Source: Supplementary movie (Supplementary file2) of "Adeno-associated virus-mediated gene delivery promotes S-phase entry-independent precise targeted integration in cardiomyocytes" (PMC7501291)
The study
The authors use viral delivery of a guide RNA and repair template, together with Cas9, to test whether a sequence can be inserted at a chosen genomic site in heart muscle cells, in mouse hearts, cultured mouse cardiomyocytes and human cardiomyocytes differentiated from induced pluripotent stem cells (hiPSC-CMs).

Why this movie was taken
It belongs to the human cell part. Monolayered, sheet-like hiPSC-CMs from a cardiomyopathy patient were transduced with AAV2 at day 14 of differentiation, then transfected with Cas9 mRNA; the related figure was imaged live seven days after transfection. The template carries tdTomato (red), designed to be fused to the C-terminus of MLC2v, a sarcomere protein encoded by MYL2. Single panel: the first frame is grey transmitted light only, the last has red overlaid. Frame interval is not stated (the related figure shows images every 0.4 s). A scale bar is at bottom right; its length is uncertain (20 µm in the related figure).

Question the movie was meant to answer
Is there red signal in the living cell sheet, how is it distributed, and does it or the sheet change over time?

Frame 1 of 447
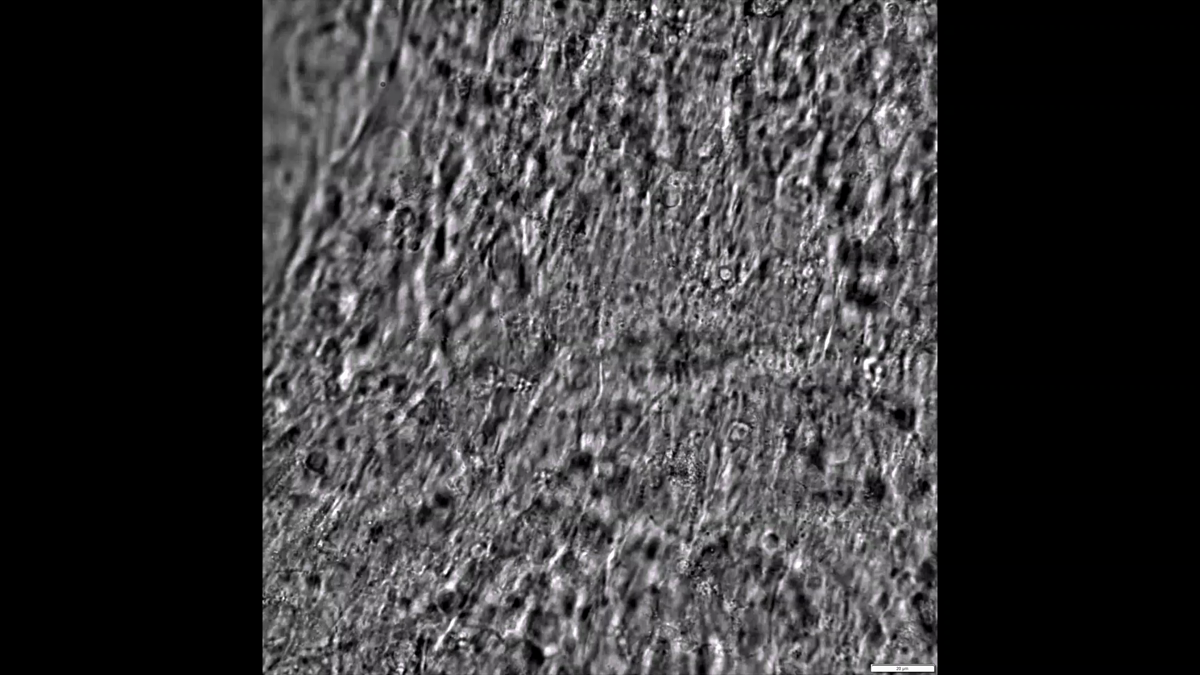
This is a living sheet of human cardiomyocytes made from a cardiomyopathy patient's stem cells. Such cells typically fire spontaneously: depolarisation admits calcium, which releases more from internal stores and lets myosin pull on actin, while gap junctions spread the beat from cell to cell. MLC2v, the ventricular regulatory light chain, wraps the myosin neck and tunes force.

The experiment asks whether Cas9, made briefly from mRNA, can cut MYL2 and let the cell copy in tdTomato from the AAV2 template. Template-directed repair is usually weak in cells that have left the cycle, as maturing cardiomyocytes largely have. An in-frame fusion should glow only where MYL2 is active, and should follow the thick filaments if it assembles normally. A dark cell could be unedited, edited without the insert, or not expressing MYL2.

Here the sheet is dense and continuous, its cells largely aligned along a shared oblique axis, with elongated ridges that probably reflect cell borders and contractile bundles. Granular clusters and round vesicles are scattered among them, perhaps lipid droplets or debris from stressed cells; a smoother area at one corner may be a thinner or flatter region. Individual sarcomeres are not clearly resolved. Only transmitted light is displayed, so editing cannot yet be judged, nor can one frame show beating.

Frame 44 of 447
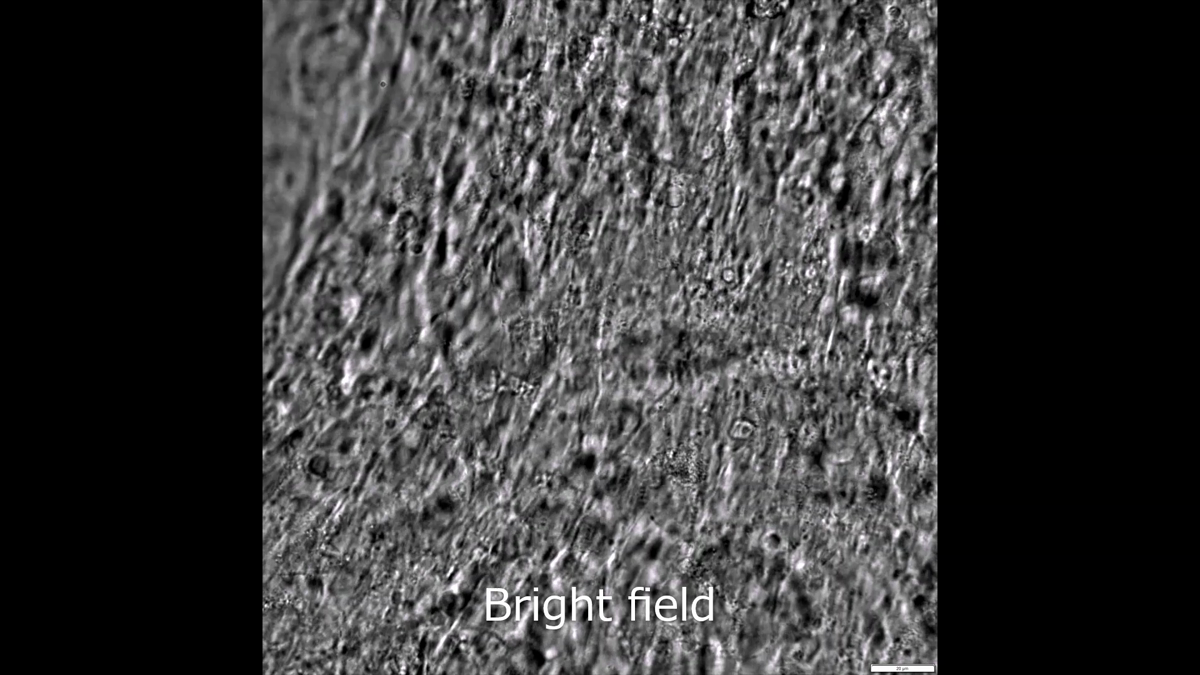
The sheet has just begun to contract after a true rest: its cardiomyocytes lie still for most of the interval, then the whole field starts to move in the same image. In the last few images, landmarks toward the smooth corner's side move by about 1–2 µm, mostly along the tissue, if the bar is 20 µm. Those on the opposite side move less than about 1 µm and more sideways. Such uneven displacement argues against simple stage drift and fits cells shortening and pulling on their neighbours. A start everywhere at once is expected if the electrical trigger crosses this small field faster than one image.

The fine texture between the aligned ridges is also rearranged, probably because cells thicken or move through focus as their myofibrils shorten. The smooth corner region changes less, which suggests it is less contractile or only passively tethered.

One displacement does not establish a rhythm; return and repetition would. The opening stillness contains fresh images rather than one held picture, so the sheet really was quiet before this beat, for an unknown time. Only transmitted light is shown, so MLC2v–tdTomato remains untested.

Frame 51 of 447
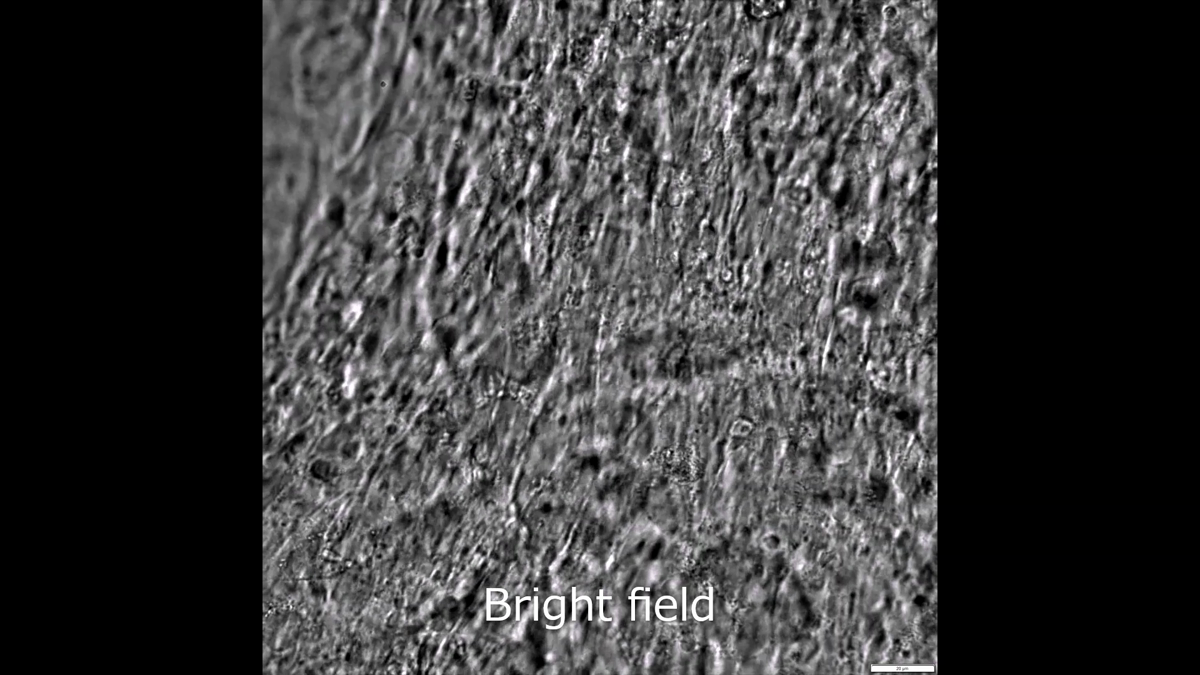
The sheet is still contracting, and the pull is strongest on the smooth corner's side. There, vesicles and bright granules shift about 1–2 µm, mainly along the tissue and slightly inward, while cells on the opposite side turn round and move about 0.5 µm toward them. Opposed sideways movement cannot be stage drift; it suggests coupled cells pulling toward a shared region, although some cells may be stretched by stronger neighbours.

Both sides move in every new image of the interval, by smaller and smaller amounts. This decline is expected as the fast phase of shortening ends and the force of the cells meets the resistance of neighbours and substrate. Neither side clearly leads, so no wave of activation can be followed here. Around a granular cell, rounded outlines and fine lines become clearer, probably because thickening cells cross the focal plane.

No return is established, so rhythmic beating is still unproven, and MLC2v–tdTomato is not yet displayed.

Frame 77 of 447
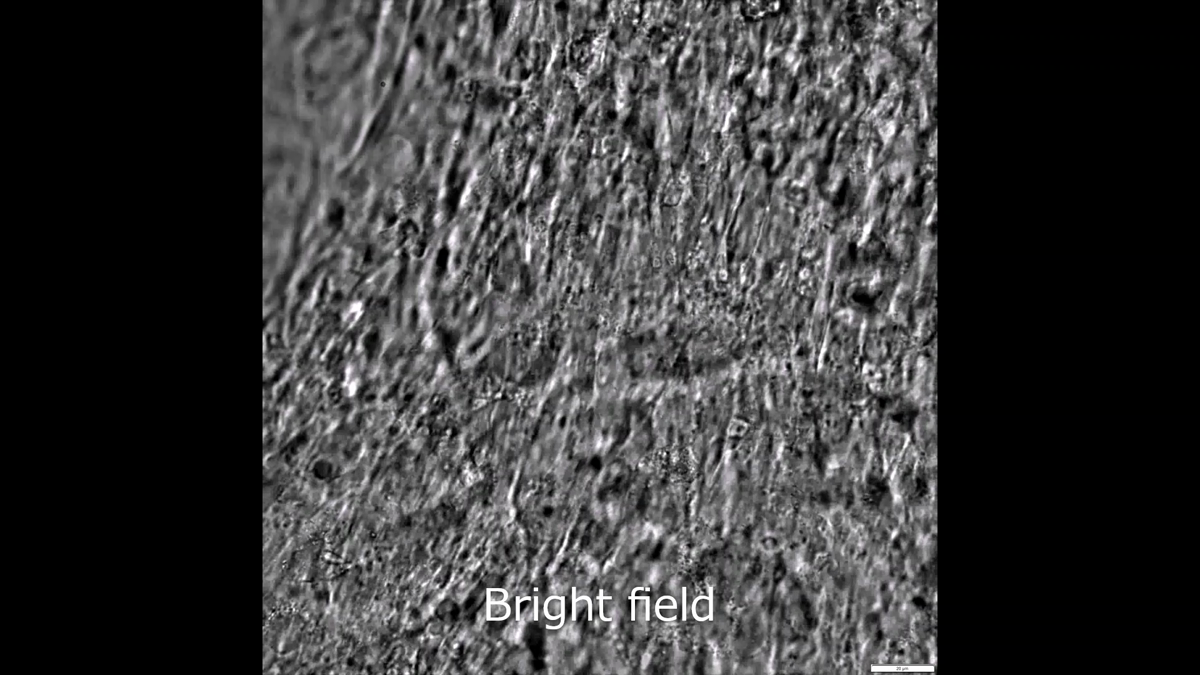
The sheet has reached the plateau of its contraction: shortening slows almost to a stop while the cells hold tension, and only the far side creeps inward. Ringed vesicles, a granular cell and a bright cell border far from the smooth corner drift about 1 µm toward the middle of the sheet, while landmarks nearer the corner move less than about 0.6 µm. This supports cardiomyocytes holding tension and pulling through their junctions and matrix, although stronger neighbours could draw the far side in passively.

Movement is smallest in the middle of the interval and quickens again just at its end, mostly on the far side. Fine lines and vesicle outlines sharpen midway, as cells probably stay thickened in focus. The displacement grows smoothly from image to image, so this is one well-sampled contraction and not several fast beats sampled too sparsely; its duration in seconds remains unknown. Rigid culture surfaces make hiPSC-CM sheets contract in several phases even when the electrical signal is uniform (PMC9299844), so an uneven plateau need not mean uneven activation.

No clear return has appeared, so rhythmic beating is unproven; MLC2v–tdTomato is still not displayed.

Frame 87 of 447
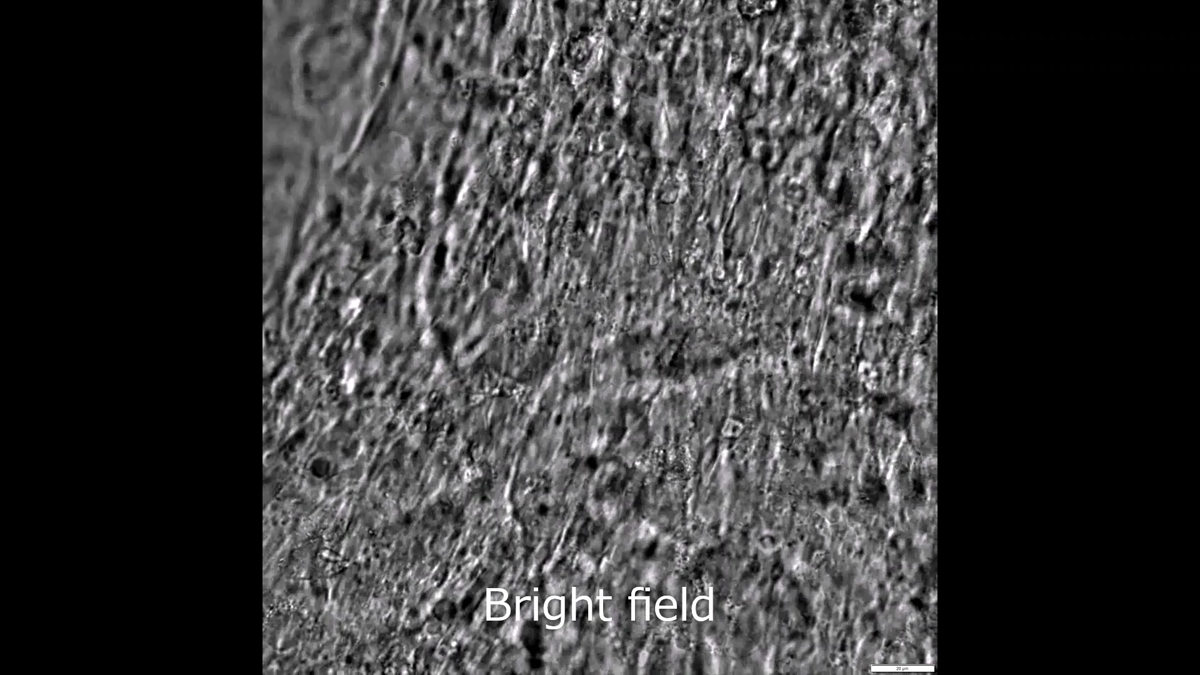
The sheet starts to release on the side near the smooth corner while its far side is still drawn toward that corner. Near-side landmarks reverse and recover about 1 µm of their earlier displacement. Cells in the middle and far side, marked by the ringed vesicle, the granular cell and a long cell border, move about 1–1.4 µm the same way. For them this adds to the pull. Probably the near-side cells are relaxing and recoiling along the tissue, and they drag their still-coupled neighbours with them.

Over this interval alone the movement is nearly uniform, so it cannot by itself exclude a shift of the whole field. The link to contraction rests on the near side retracing its own path and on the far side having moved differently just before.

Movement is continuous and gathers speed from image to image. In the corner, a rounded outline and ridges sharpen at the end, so even this quieter region probably changes height, unless focus shifted.

The near-side reversal is the first return, but the far side has not come back, so rhythmic beating remains unproven. MLC2v–tdTomato is still not displayed.

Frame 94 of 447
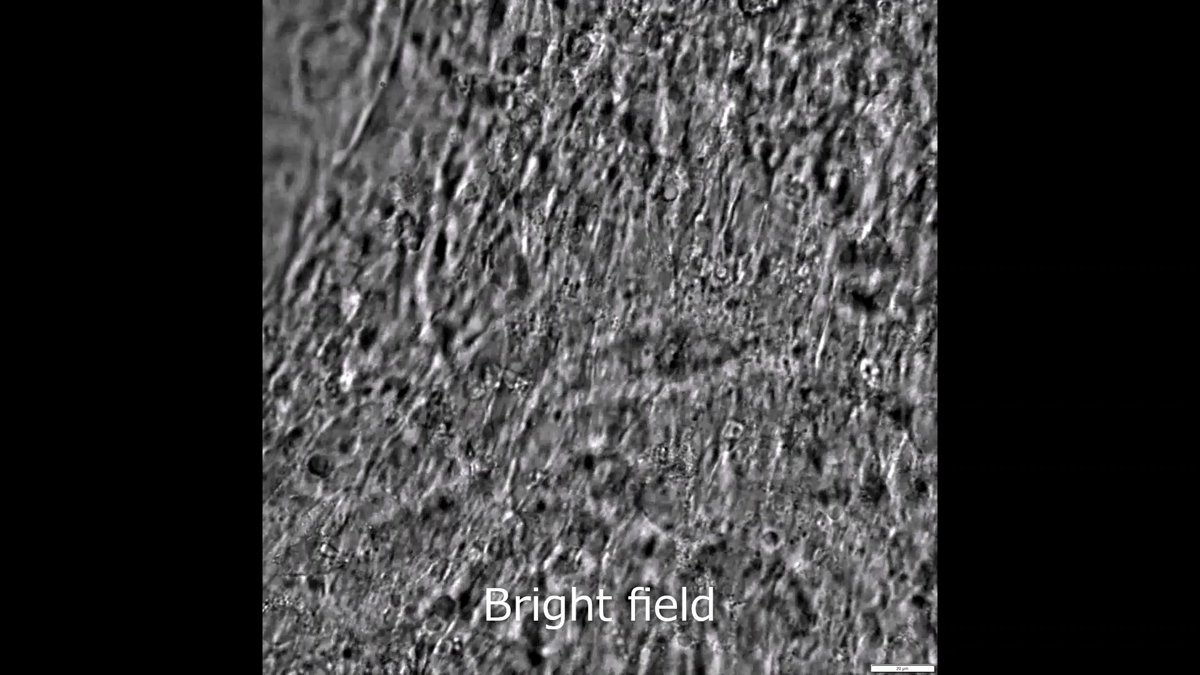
The sheet is now letting go across its whole width, as expected if contracting cardiomyocytes relax and their stretched neighbours and matrix recoil. Most landmarks slide back along the tissue by about 1–1.5 µm, fastest on the smooth corner's side and in the middle, and least at the far side. At the same time the two sides begin to part: near-side granules and a dark round vesicle move slightly outward, and far-side vesicles turn and move up to about 0.5 µm away from the corner. Parting sides cannot come from stage drift alone, though a second group of cells pulling outward could also produce them.

The release advances in every new image and is among the fastest movement of this phase. Fine lines fan out around a granular cluster while two granular cells blur, so cell height is probably changing as myofibrils lengthen, unless focus moved.

This is the first sign of return on the far side, making a contraction–relaxation cycle more likely. Return is only partial and has not repeated, so rhythm is unproven. MLC2v–tdTomato is still not displayed.

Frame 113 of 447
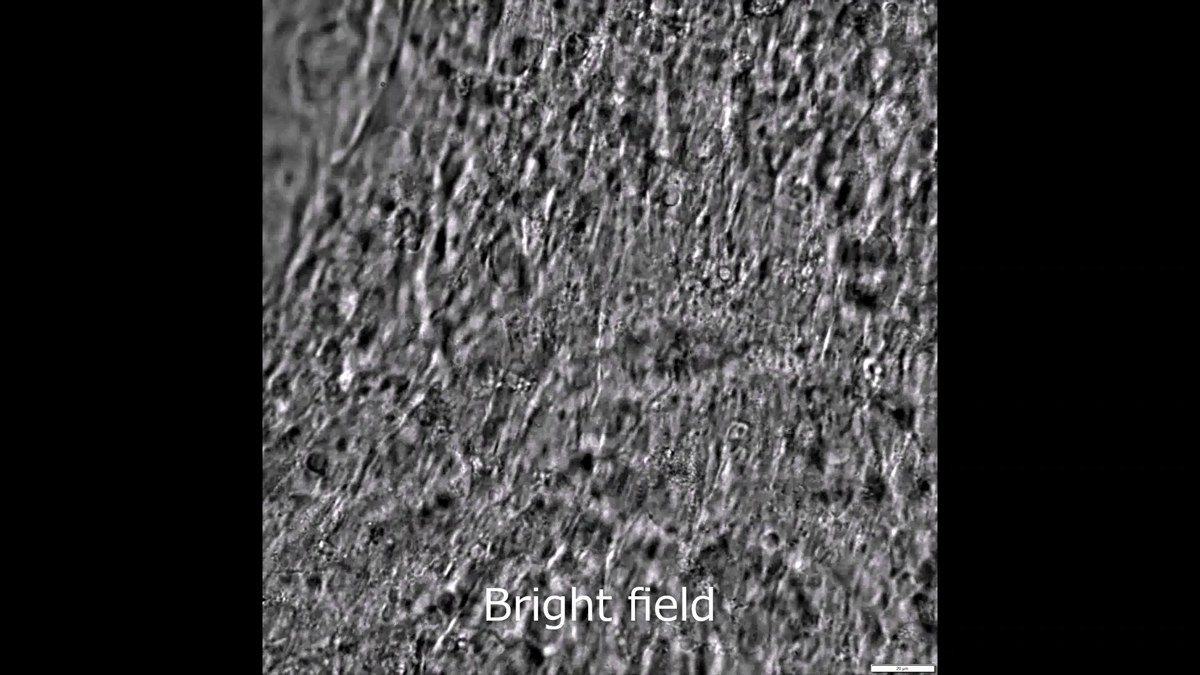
The sheet is still relaxing, and the far side is now giving back much of the distance it was pulled. As myosin lets go of actin, stretched neighbours and matrix probably recoil and draw these cells outward again. The ringed vesicles, the granular cell and the far-side tissue around them move about 1–1.5 µm away from the smooth corner. Landmarks near the corner finish their own return with less than about 1 µm of movement in a different direction, so drift alone cannot explain it.

Most of the movement comes early and then tails off smoothly, as expected when tension runs down. Vesicle rings sharpen and a fine line appears between the central cells, probably as cell height changes.

By the end most landmarks lie within about 0.5 µm of where they rested before the contraction. Taken with the earlier inward pull, this completes most of one contraction–relaxation cycle. A second cycle is needed to show rhythm, and MLC2v–tdTomato is still not displayed.

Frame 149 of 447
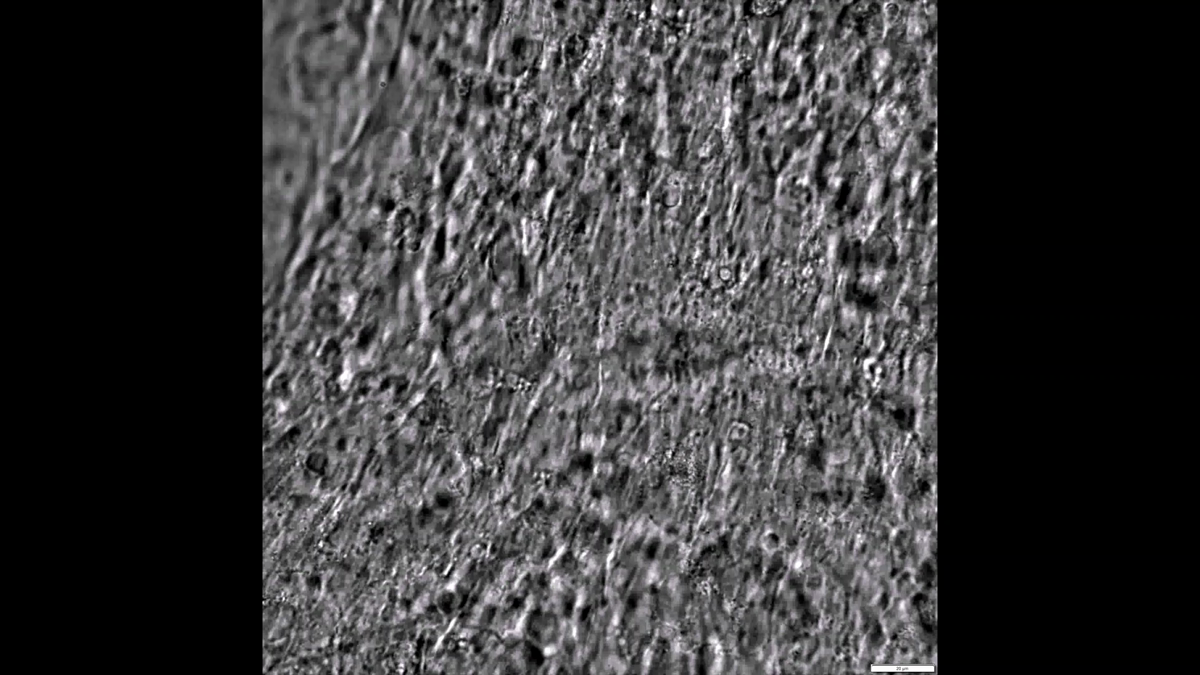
The sheet has settled, consistent with cardiomyocytes at low tension after the earlier recoil. The ringed vesicles, the granular cell and the long cell border far from the smooth corner stay within about 0.3 µm of their earlier positions, and landmarks near the corner hold too. Most now lie about 0.3 µm from where they were before the contraction, so the deformation was almost fully reversible. In a resting cardiomyocyte, calcium is pumped back into stores and few myosin heads stay on actin, but none of that is measured here.

Late in the interval, the corner outline and one central vesicle ring soften while a fine line between central cells sharpens. Small height changes could do this, but so could a slight focus shift, so it is not evidence of a new beat.

The pause contains fresh images, so the cells really are quiet. No second beat follows before this view ends, so the beat interval is longer than the whole contraction and recoil just seen, but its length is unknown. Rhythm remains unproven, and MLC2v–tdTomato is still not displayed.

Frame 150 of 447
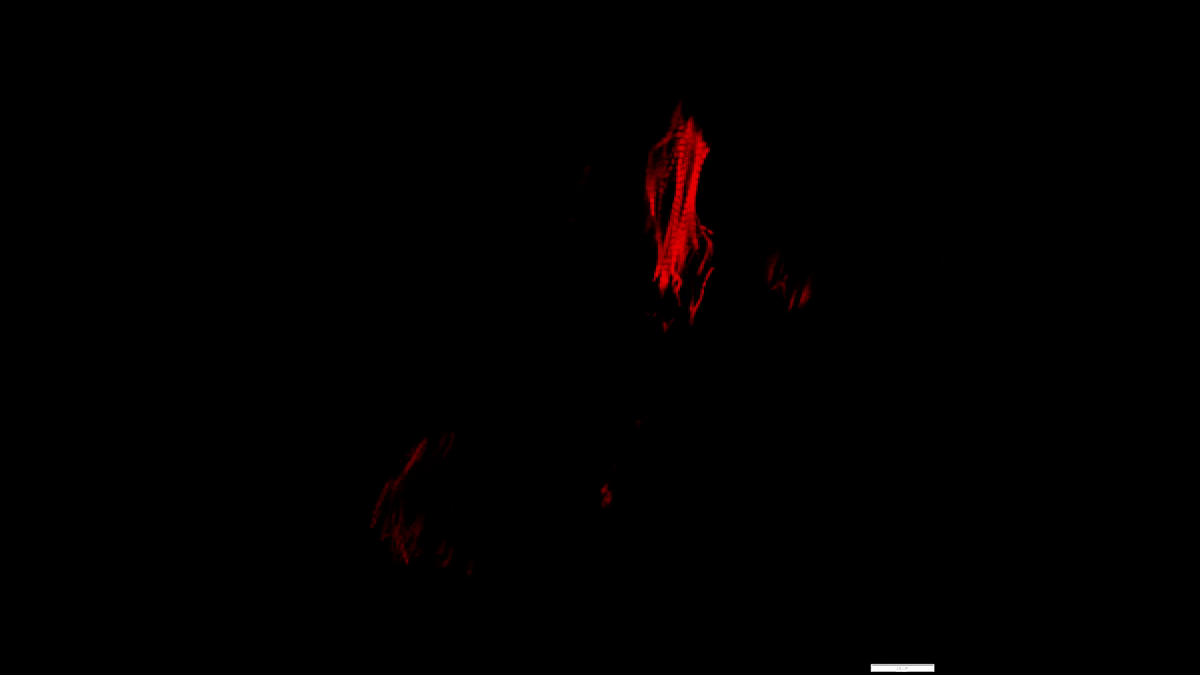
The edited protein is now on display, and it has built into the contractile machinery of a few cells. One cardiomyocyte in the middle of the sheet, about 65 µm long if the bar is 20 µm, carries bright MLC2v–tdTomato in parallel myofibrils that run roughly along the sheet's axis. The signal is cross-banded at about 2 µm, a typical sarcomere length. Free tdTomato would fill the cytoplasm, so the banding suggests the fusion sits on myosin in the thick filaments, with dark gaps where Z-discs and I-bands probably lie. Its sudden appearance is a switch of channel, not new expression.

Fainter filaments mark a cell toward the smooth corner's side and a small group farther out. They may express less MYL2, carry one edited allele, or lie out of focus. Most of the sheet is dark, as expected if template-directed repair is rare, though MLC2v-negative cells would also look dark. Banding supports an in-frame fusion; only sequencing would prove its genomic site.

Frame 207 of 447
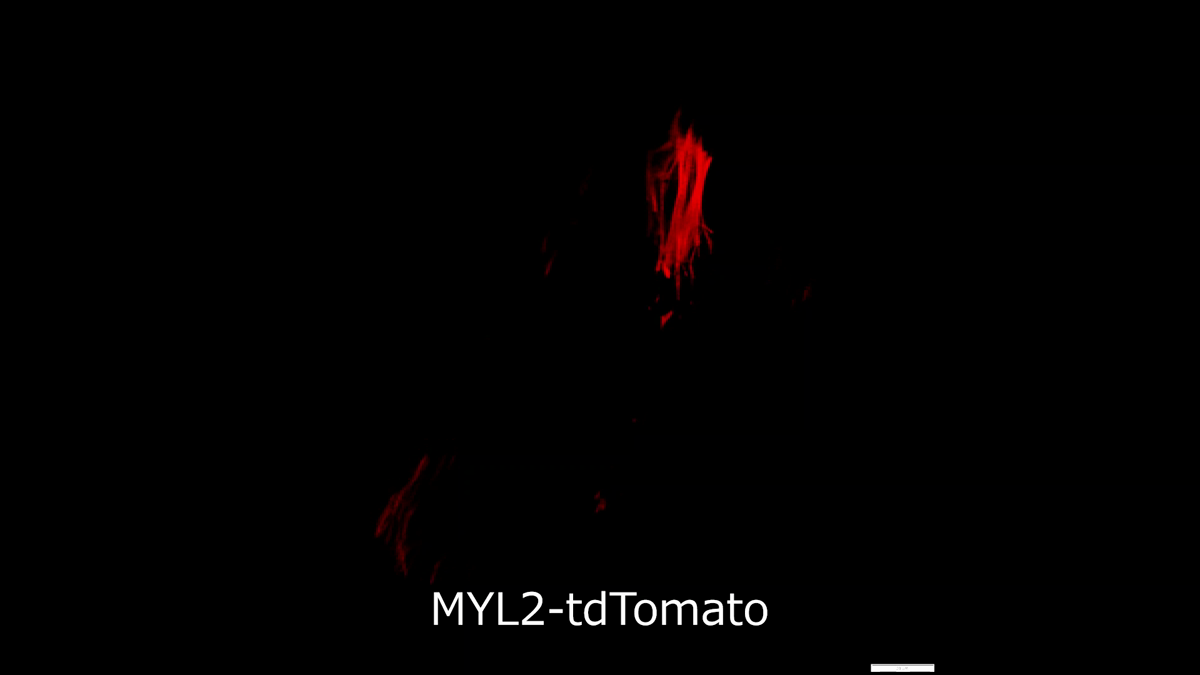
The edited cardiomyocyte now contracts, so the myosin carrying MLC2v–tdTomato sits in a cell that still shortens with the beat. After a genuine rest, its two ends move toward each other over successive images, fast at first and then slowing. Each end moves in by about 3 µm and the main bundle shortens by about 13%, if the bar is 20 µm for the distances. Sarcomeres in other hiPSC-CMs shorten by roughly 10% (PMC6485312), so this is a substantial contraction. Converging ends rule out stage drift alone, though compression by unlabelled neighbours could contribute.

The clear cross-bands merge into smoother filaments. As actin slides inward, the dark gaps between thick filaments narrow, but motion blur or defocus could also hide them.

The faintly labelled cell toward the smooth corner shifts about 3–5 µm away from the bright cell. Its leading end moves less than its trailing end, so its filaments also shorten by about 7–9% while the cell is carried along. Filaments in the group farther out fade while others appear beside the bright cell, most likely by moving through focus rather than by changing expression. Relaxation has not yet followed.

